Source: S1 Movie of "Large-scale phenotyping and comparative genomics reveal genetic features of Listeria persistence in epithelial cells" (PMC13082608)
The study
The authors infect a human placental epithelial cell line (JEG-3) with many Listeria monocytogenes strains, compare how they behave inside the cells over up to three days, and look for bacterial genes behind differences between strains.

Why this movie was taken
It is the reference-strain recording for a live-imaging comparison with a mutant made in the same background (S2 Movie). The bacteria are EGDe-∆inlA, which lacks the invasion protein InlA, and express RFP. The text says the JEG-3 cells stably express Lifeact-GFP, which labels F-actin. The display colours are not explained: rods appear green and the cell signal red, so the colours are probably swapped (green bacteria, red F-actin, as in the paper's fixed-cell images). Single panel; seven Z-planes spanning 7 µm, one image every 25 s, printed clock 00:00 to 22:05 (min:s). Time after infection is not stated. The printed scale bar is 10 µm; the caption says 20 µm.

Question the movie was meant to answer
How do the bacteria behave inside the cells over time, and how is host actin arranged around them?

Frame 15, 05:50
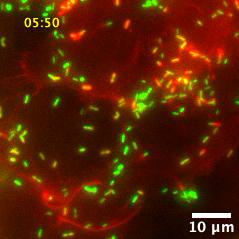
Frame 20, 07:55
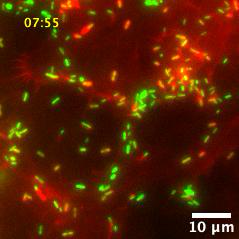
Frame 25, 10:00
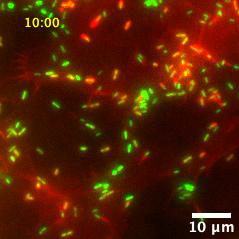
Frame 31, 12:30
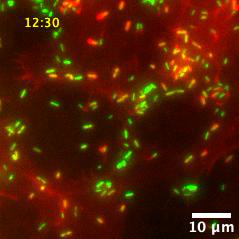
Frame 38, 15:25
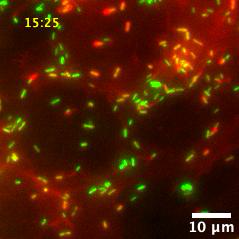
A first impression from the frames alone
Two apparent propulsion modes in the same cell layer: fast bacteria with long thin arcs and slow bacteria with short dense tails. Seen: some Lifeact arcs have fronts that advance about 12-14 µm per 25 s (roughly 0.5 µm/s by the printed bar) over several intervals. Other bacteria push compact, bright tails at about 0.06-0.1 µm/s. One looping bacterium (frames 39-43) appears to go from thick and slow to thin and faster, and its tail dims more than the speed gain alone predicts. Established: comet tail length reflects speed times filament lifetime, so fast movers should have longer tails. Inference: the range might hide distinct states, such as different ActA density or polarity, local load, or depth, rather than one continuum. About half a dozen events sampled every 25 s cannot prove bimodality, and intermediate speeds (0.2-0.3 µm/s) also occur.

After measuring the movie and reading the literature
Listeria speeds vary; two modes not shown
In one movie, 13 hand-traced Listeria moved at about 0.04 to 0.8 micrometres per second with no clear split into fast and slow kinds, and of the four fastest, two were seen to slow almost to a stop, one of them tracked clearly throughout.

Listeria in the cytosol are pushed by a tail of host actin. The first reader saw fast bacteria with long thin arcs and slow ones with compact bright tails, and asked whether these are two modes.

What counts against a simple answer comes first. The tail-brightness result that would have refuted two modes, a fall as 1/speed, was not found: pooled over 13 tracks the slope is near zero. No unbiased speed histogram, ActA signal or fast imaging exists, so distinct types cannot be excluded.

The events are real. Arcs extend, stay in place and fade, and a rod precedes the tip in several of them, though not in the crowded ones. The printed 10 µm bar is consistent with Fig 5I. The 32 traced intervals include 6 at 0.5-0.8 µm/s, 16 below 0.15 and 10 between; one component fits at least as well as two.

Do bacteria change regime? Four of 11 tracks with repeated intervals slowed more than 2.5-fold. Of the four fastest, A fell from 0.52 to 0.13 µm/s in 50 s with a rod at each tip, D had nearly stopped by frame 5, and E and G were never seen slow. None of 13 went from slow to fast. So slowing happens, but its generality rests on few bacteria.

Tails lengthen with speed (Spearman 0.64; medians 13.3 and 3.9 µm), less than in proportion. They fade at overlapping rates behind fast and slow bacteria, with a hint that slow ones fade more slowly. Fast tails are not generally thin or faint.

The looping bacterium does dim more than its speed gain predicts, fourfold for 1.6-fold, and so does one other. Both built a dense tail at nearly the same place and thinned on leaving. This suggests place rather than type: a barrier, or a change of depth. With two cases and an unstated projection, the cause is untested.

In the folP mutant movie long transient tails are about ninefold rarer, and both appearances occur. The paper reports lower motility (Fig 5H) and ActA levels (Figs 4 and 5), but I found nothing on speed spread or modes. In HeLa, published work shows speed and tail length falling together (PMC3236215) and mean speeds of 0.34-0.61 µm/s (PMC4534642). I judge this ordinary, variable actin motility (0.7).

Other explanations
1) Stable bacterial types (ActA amount or polarity). For: 2 of 4 fast tracks (E, G) stay fast while seen, and no slow one becomes fast; ActA affects speed (PMC2699634); Fig 4D-E shows uneven ActA. Against: A goes 0.52 to 0.13 in 50 s. Simple two-type version about 0.12; stable differences layered on a continuum about 0.3. ActA not imaged.
2) Depth or focus makes tails look faint. For: C crosses a dark area; projection unstated. Against as a general cause: the 6 fast intervals are as bright as many slow ones. About 0.4 for C and J.
3) Load gives denser slow tails. For: C, J, B f10; age-corrected within-track slope -0.40. Against: slow M, K and B f12 have weak tails; pooled slope near 0. About 0.5 as a contributor.
4) Mis-linked tracks at 25 s. F (no rod identified), G f22, E f47 and D f2-3 are exposed. About 0.25 that at least one is wrong; A and B are the safest.
5) Host cables or ruffles. Against: rods at tips in A, D, G f21, E f46. About 0.05 overall; not excluded for F.
6) Hosts differ in Lifeact level: background-normalised pooled slopes are 0.01 to -0.27, so not enough alone.

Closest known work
Nearest: PMC3236215 (opened passages). HeLa, 16.7±4.2 µm/min (0.28 µm/s), tails 18.4±5.8 µm; dynamin2 depletion lowers both. Same: speed and tail length vary together, similar range. Differs: averages over bacteria. Left as new: only that individual bacteria in JEG-3 slow down with shortening tails (clear in 1, track A), and that tail brightness hardly tracks speed.
PMC4534642 (opened passages): EGDe-background in HeLa, 20.1 µm/min (0.34 µm/s), 36.4 µm/min (0.61 µm/s) after lamellipodin depletion, without a tail length change. Same: covers most fast arcs, not the 0.80 interval.
PMC2699634 (opened passages): speed correlates with total ActA; ultrapolar 0.093 against 0.073 µm/s. Same: bacterial heterogeneity. Differs: smaller range.
PMC532387 (opened passages): simulation with runs, pauses and variable-density tails; quotes 1.4 µm/s in vivo (Dabiri 1990).
PMC3930863 (opening only): junction tension opposes protrusions; a lead.

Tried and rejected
Whole-frame registration probably locked to the scale bar and was not used; local registration f40-f51 (4 and 2 px) served only to compare sites C and J. Tail-decay comparison is weak: bacteria re-cross segments (E, C loop) and may still be depositing actin. A bootstrap crashed and was rerun. The V-shaped arc at f16 (one bacterium at about 0.8 µm/s, or two) was left out. Automatic linking was not attempted because of crowding at 25 s. Checking for rods weakened F, G f22 and E f47-48. The earlier claim that fast-to-slow change is general was narrowed to A, with D by eye.

